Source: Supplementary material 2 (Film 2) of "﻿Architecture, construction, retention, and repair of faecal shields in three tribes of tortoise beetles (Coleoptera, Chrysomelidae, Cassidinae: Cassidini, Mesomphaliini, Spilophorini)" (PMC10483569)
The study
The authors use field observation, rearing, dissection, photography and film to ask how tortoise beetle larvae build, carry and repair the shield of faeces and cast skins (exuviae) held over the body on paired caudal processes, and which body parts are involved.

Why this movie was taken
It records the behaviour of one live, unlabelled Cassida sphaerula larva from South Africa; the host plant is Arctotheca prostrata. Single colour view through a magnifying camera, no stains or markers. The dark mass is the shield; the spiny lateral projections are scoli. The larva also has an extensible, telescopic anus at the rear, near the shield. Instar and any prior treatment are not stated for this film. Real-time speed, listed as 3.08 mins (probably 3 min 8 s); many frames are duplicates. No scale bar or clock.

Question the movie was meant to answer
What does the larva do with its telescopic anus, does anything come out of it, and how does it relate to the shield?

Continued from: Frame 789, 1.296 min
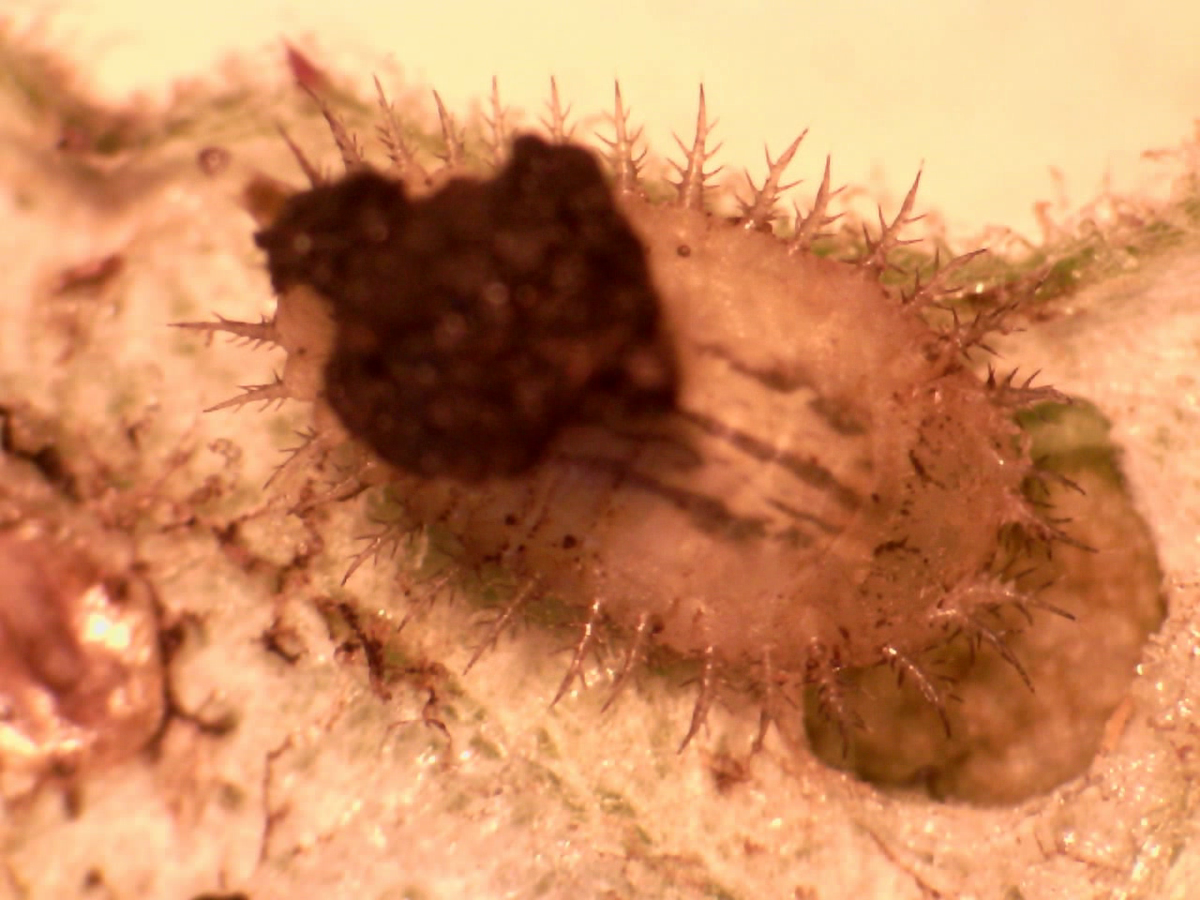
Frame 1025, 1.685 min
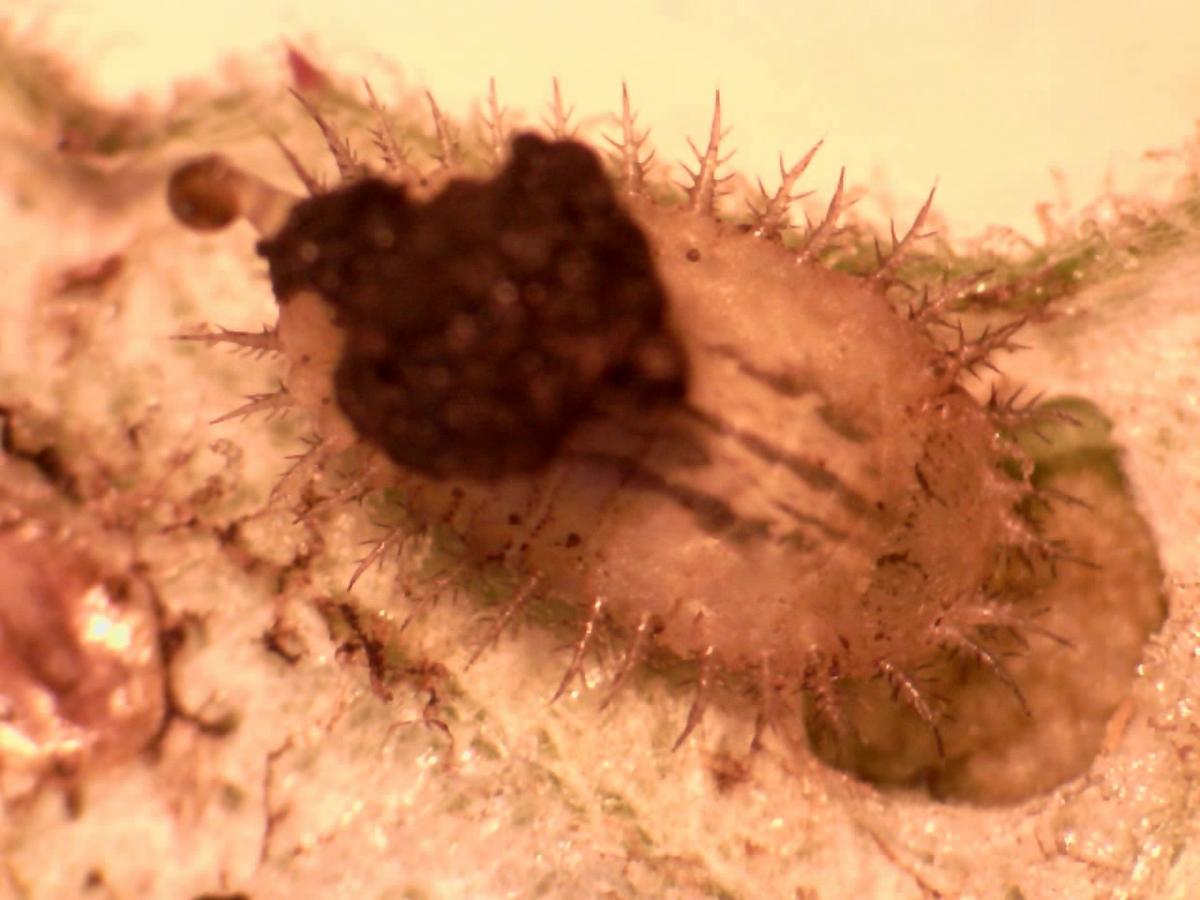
The larva now expels brown fluid through its extended anus, in pulses. In the first three seconds a brown column fills the pale tube from base to tip, covering a tube length of about 10% of body length. Half a second or so later it bursts from the tip as a round drop, and the tube pales behind it. A second brown slug follows at once and joins the drop, so by about five seconds one smooth brown bead hangs beside the tip. Such separate slugs probably reflect waves of hindgut contraction, with or without a rise in blood pressure.

The larva holds this bead at steady size for about fifteen seconds, rocking it with the body while the leaf stays fixed. Near 1.63 min a third slug enters the tube. A new, paler drop swells at the tip beside the bead, browns, and within about half a second the two merge into one sphere roughly a fifth wider, so its volume grows by well over half. Two drops fusing into a sphere is how free liquid behaves under surface tension, and it argues strongly against contents enclosed in anal membrane.

The larva has not dabbed the bead onto the shield, and the shield has gained nothing visible, so defence, water expulsion and later shield building all remain possible purposes.

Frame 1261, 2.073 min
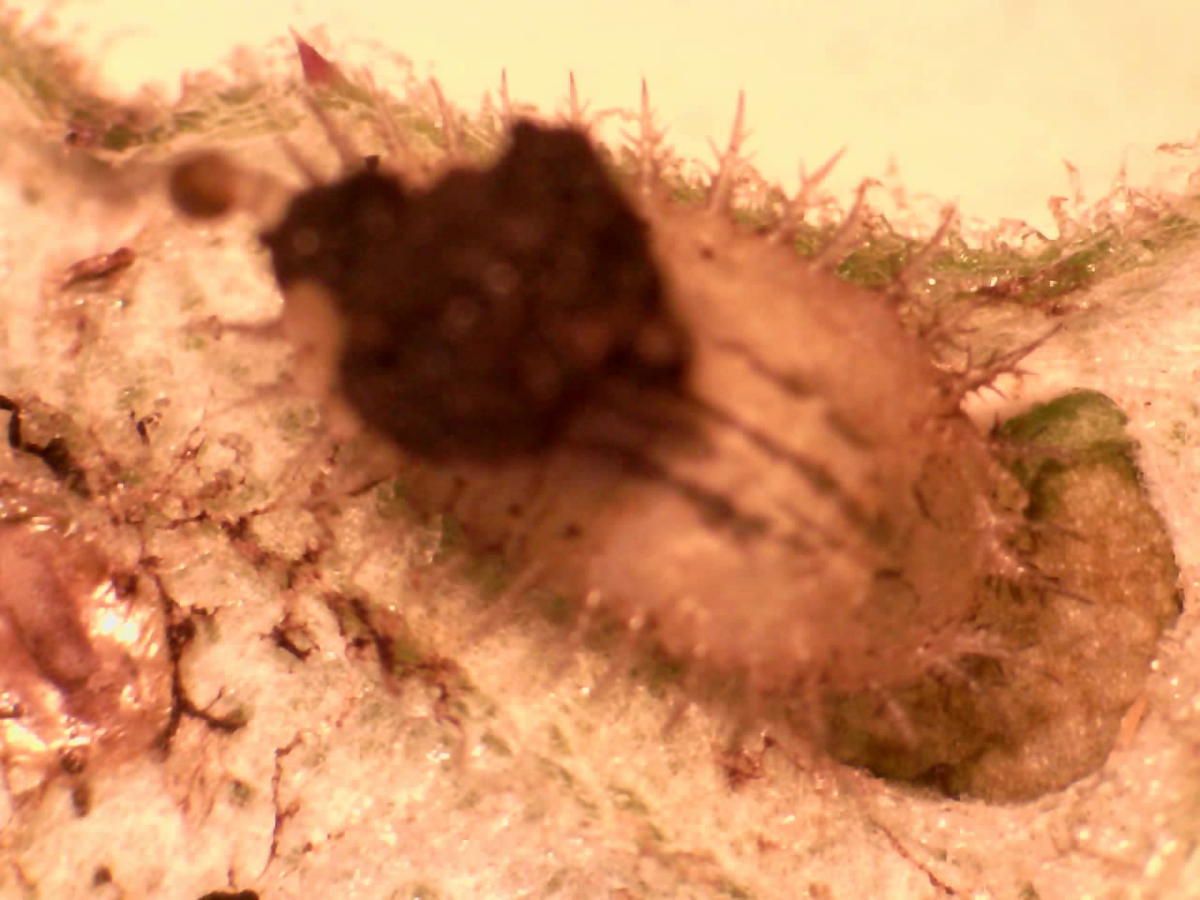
The larva is holding the expelled fluid at the tip of its extended anus, neither dropping it nor carrying it to the shield. For another 23 seconds the brown bead stays at the end of the pale tube, at about the same size and distance from the shield's tail-side lobe. No further brown slug enters the tube, so expulsion has paused, and sustained blood pressure with steady muscle tone probably keeps the tube out. Surface tension, perhaps helped by viscosity, is enough to make a drop cling this long.

The body continues its slight rocking: about eight seconds in, bead and shield shift headward together, then swing back rearward within some four seconds by about 2% of body length, while the leaf hardly moves. The tube shows no separate aiming movement. The head end also draws back a little from the near corner of the feeding patch, uncovering more of it, so the trunk is retreating or pivoting slightly as well as rocking; the feet are hidden, so a small step is possible. Later shifts are harder to judge because focus sinks to the leaf, which also softens the bead's outline. The shield has gained no visible material, so this behaviour still shows expulsion and holding, not building or repair.

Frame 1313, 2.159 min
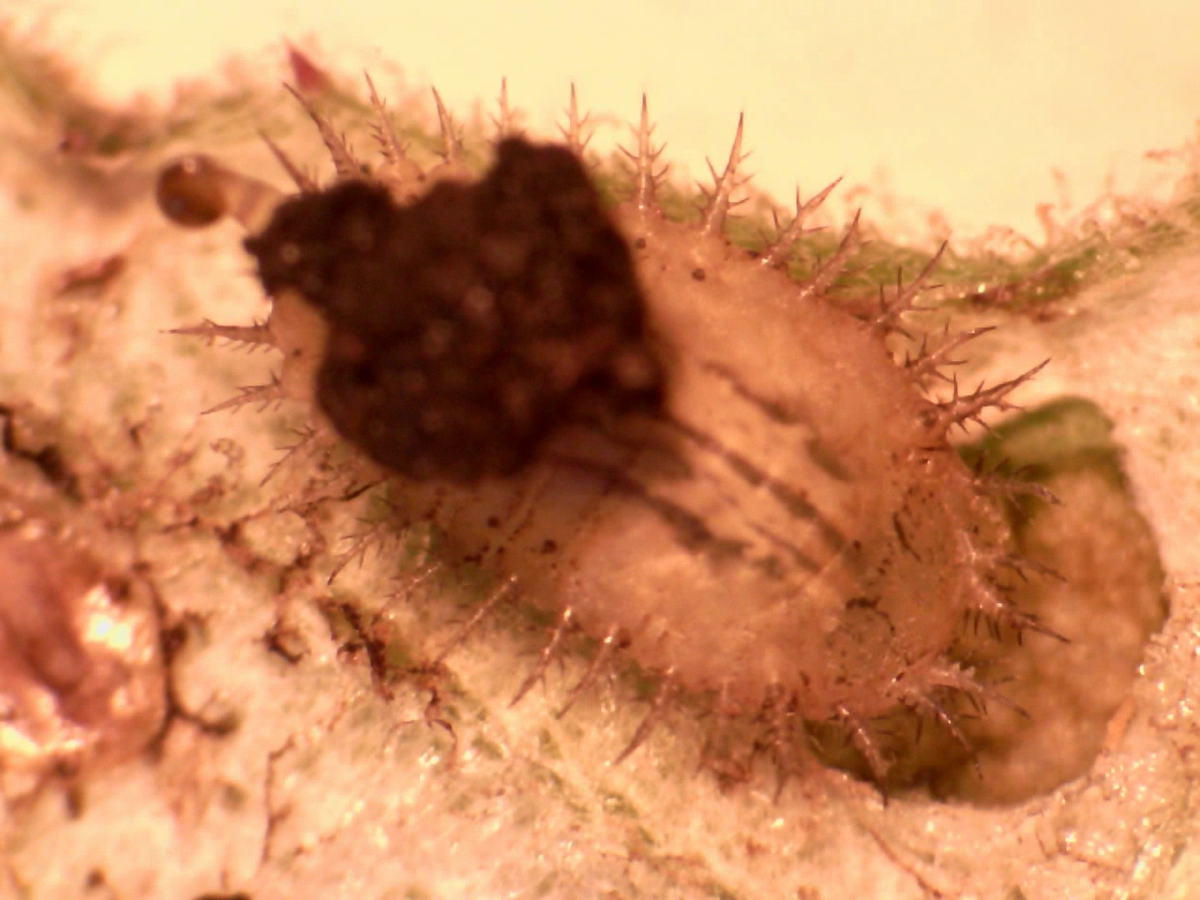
The larva is still holding the expelled fluid at the tip of its extended anus, with no visible transfer to the shield. As focus rises to the scoli, the bead sharpens into a smooth, dark-rimmed brown sphere with a small highlight, still joined to the pale tube. It has not clearly grown, so expulsion remains paused. The smooth surface fits a liquid drop, as its earlier fusion from two drops implied, and it argues against a firm, fibrous pellet.

The bead sharpens with the scoli while the shield stays softer, so the anus is probably holding it near the height of the body margin, below the top of the shield. In roughly the last second, shield, dorsal spots and bead shift rearward together while the leaf barely moves. This suggests another small body rock, though changing focus could exaggerate it. The gap between bead and shield stays the same, so the tube is neither extending nor retracting.

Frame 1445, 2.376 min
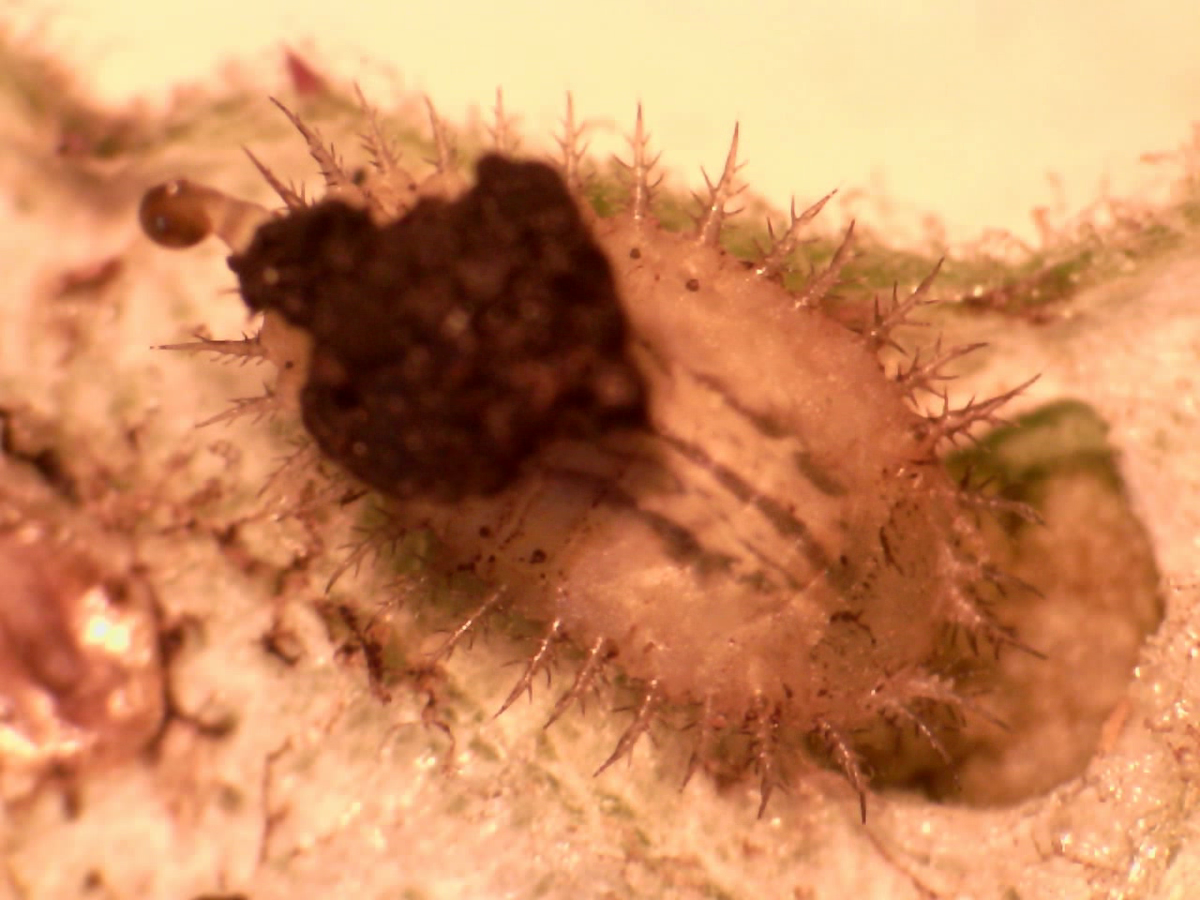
The larva is swaying its trunk while still holding the expelled fluid at its anal tip, neither dropping it nor passing it to the shield. Within the first two seconds dorsal spots and marginal scoli at both ends shift rearward together by a little over 1% of body length, with bead and shield moving about twice as far. They partly swing back over the middle of the interval, then move away from the leaf edge again by the end, while the leaf and feeding patch stay fixed. Rear and head-end scoli travel by similar amounts, so the larva is probably leaning or sliding its whole trunk rather than bending only its rear. The head end again uncovers slightly more of the feeding patch's near corner, so some of the shift is a small net retreat.

The anus keeps the bead at nearly the same distance from the shield and at about the same size, so the tube is carried passively and expulsion remains paused. The bead and its neck now look crisper as the shield sharpens too, so the bead may sit higher than my last note suggested. Its smooth outline against the pale tube fits a clinging drop. The shield gains nothing visible.

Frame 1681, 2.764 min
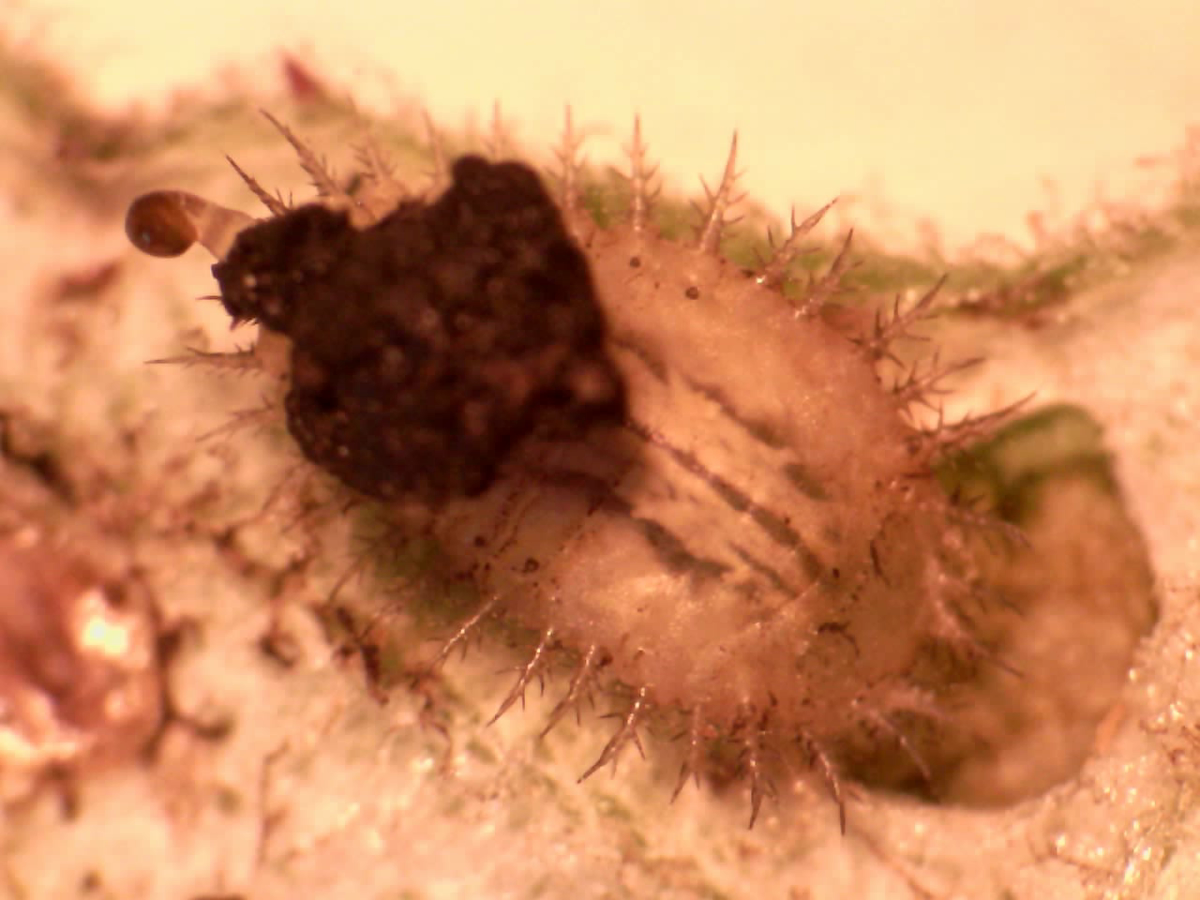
The larva keeps rocking while holding the brown bead at its anal tip, still without a dab onto the shield. The rear first leans toward the leaf edge and head, then swings back by about 4% of body length at the shield. Near the end it makes a smaller stroke, headward and then rearward in about eight seconds, while the leaf stays fixed. In the backward swings the head-end scoli move about as far as the rear scoli, so the whole trunk is probably shifting on its legs as well as flexing at the rear.

By the end the shield has shifted rearward more than the dorsal spots, uncovering more of the stripes. The caudal processes may be tilting it slightly, though its height could exaggerate a body lean. The anus keeps the bead at almost the same distance from the shield, so the tube is carried along rather than aimed.

The bead has not grown and no new slug passes down the tube. In the last two or three seconds the bead changes how it sits: it had hung beside the tip, and now it caps the end of the tube, with brown tapering onto the upper side of the tip. The liquid has probably slid over the tip, or a little has been drawn back into it. The shield gains nothing visible.

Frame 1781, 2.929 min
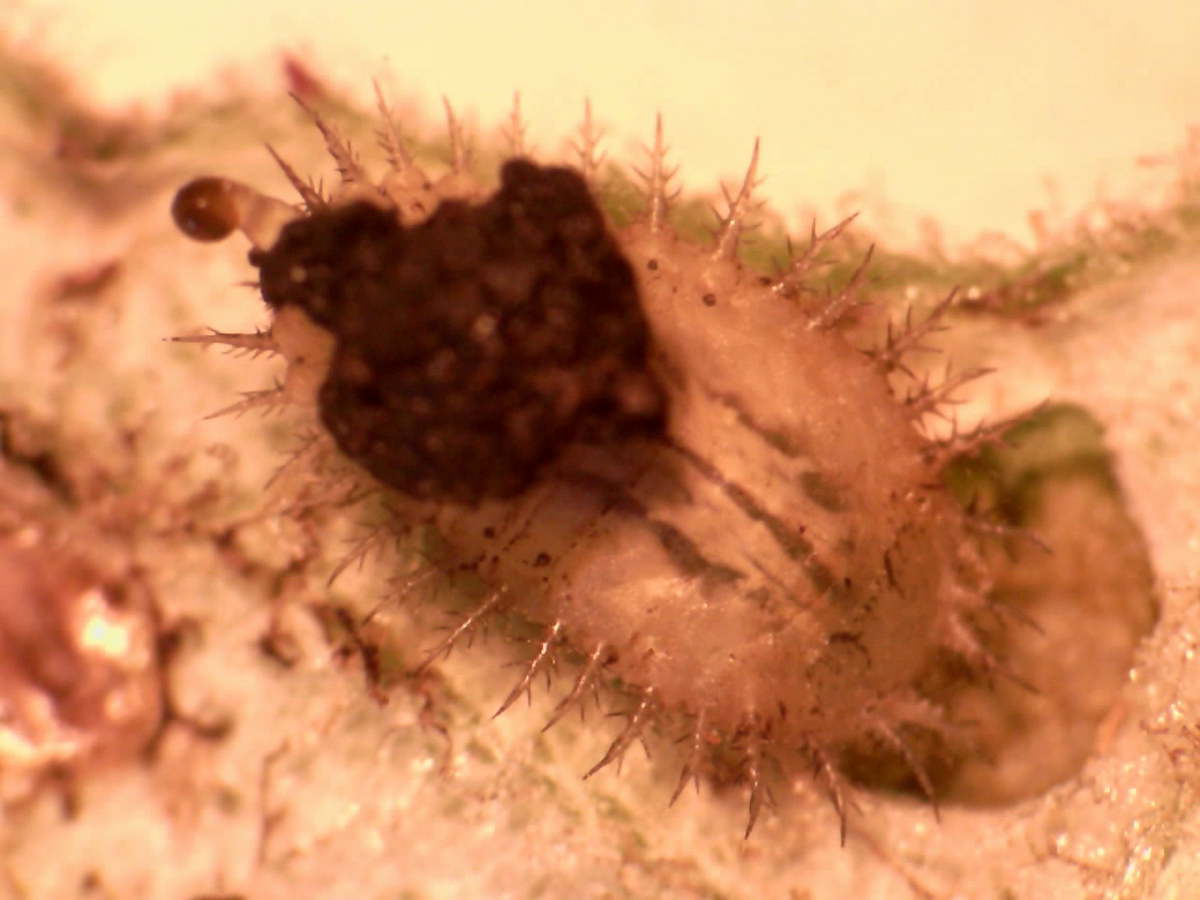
The larva draws its hind body headward in another rocking stroke, still holding the brown bead at its anal tip. For about eight seconds it only creeps, then most of the movement comes in roughly the last two seconds. Rear scoli, bead and shield travel farther than the mid-back spots, and head-end scoli move least while the leaf stays fixed. This gradient fits body-wall muscles shortening or bending the rear over planted feet, rather than a step.

The shield moves headward about three times as far as the dorsal spots, covering more of the stripes and exposing more pale tail-side margin. That reverses the previous rearward shift. The caudal processes may be tilting the shield, though its height could exaggerate a body lean.

The anus keeps the bead attached, at similar size and nearly the same distance from the shield. The brown taper onto the tube's tip persists for most of the interval and only softens with focus at the end, so it was not just a passing deformation: the drop still caps the tube. Nothing visibly reaches the shield.

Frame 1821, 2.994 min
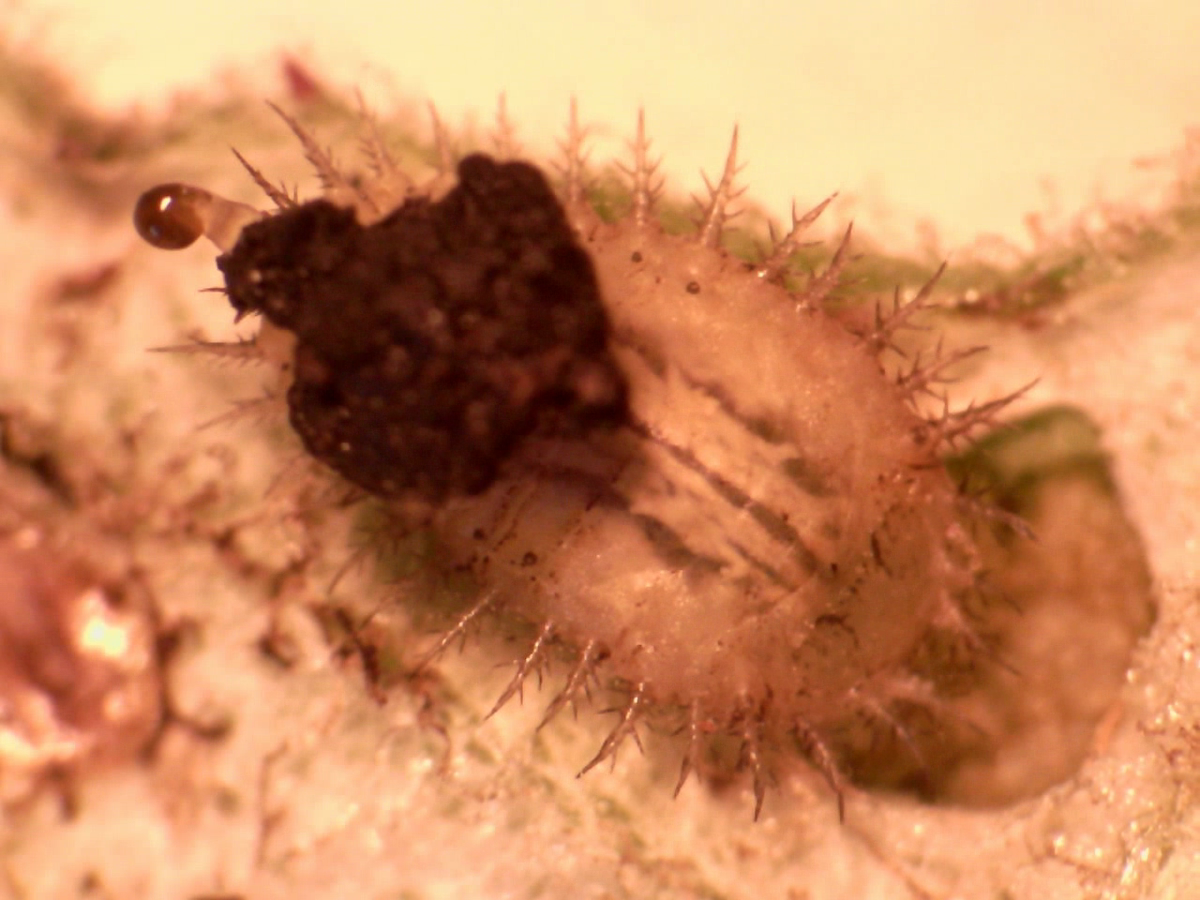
The larva now swings its hind body rearward, undoing the last headward stroke, and it still holds the brown bead at its anal tip. The swing is not smooth: over about four seconds the rear advances in steps with brief partial reversals. Body-wall muscles are probably contracting and easing in turn while the feet stay planted, as the feeding patch and leaf marks do not move.

The shield shifts roughly four times as far as the mid-back spots, about 4% of body length, uncovering more of the dorsal stripes. The bead travels almost exactly with the shield and farther than the rear scoli. Anus and caudal processes may therefore be carried together by the flexing abdominal tip, without separate aiming of the tube, although rising focus and the height of both could exaggerate their motion.

The bead keeps its size and looks glossy and translucent, which fits fluid better than packed faeces, and brown still extends onto the tube's tip. Fluid has now been held for more than a minute and a half since the first drop, with no visible transfer to the shield, so its purpose remains unresolved.

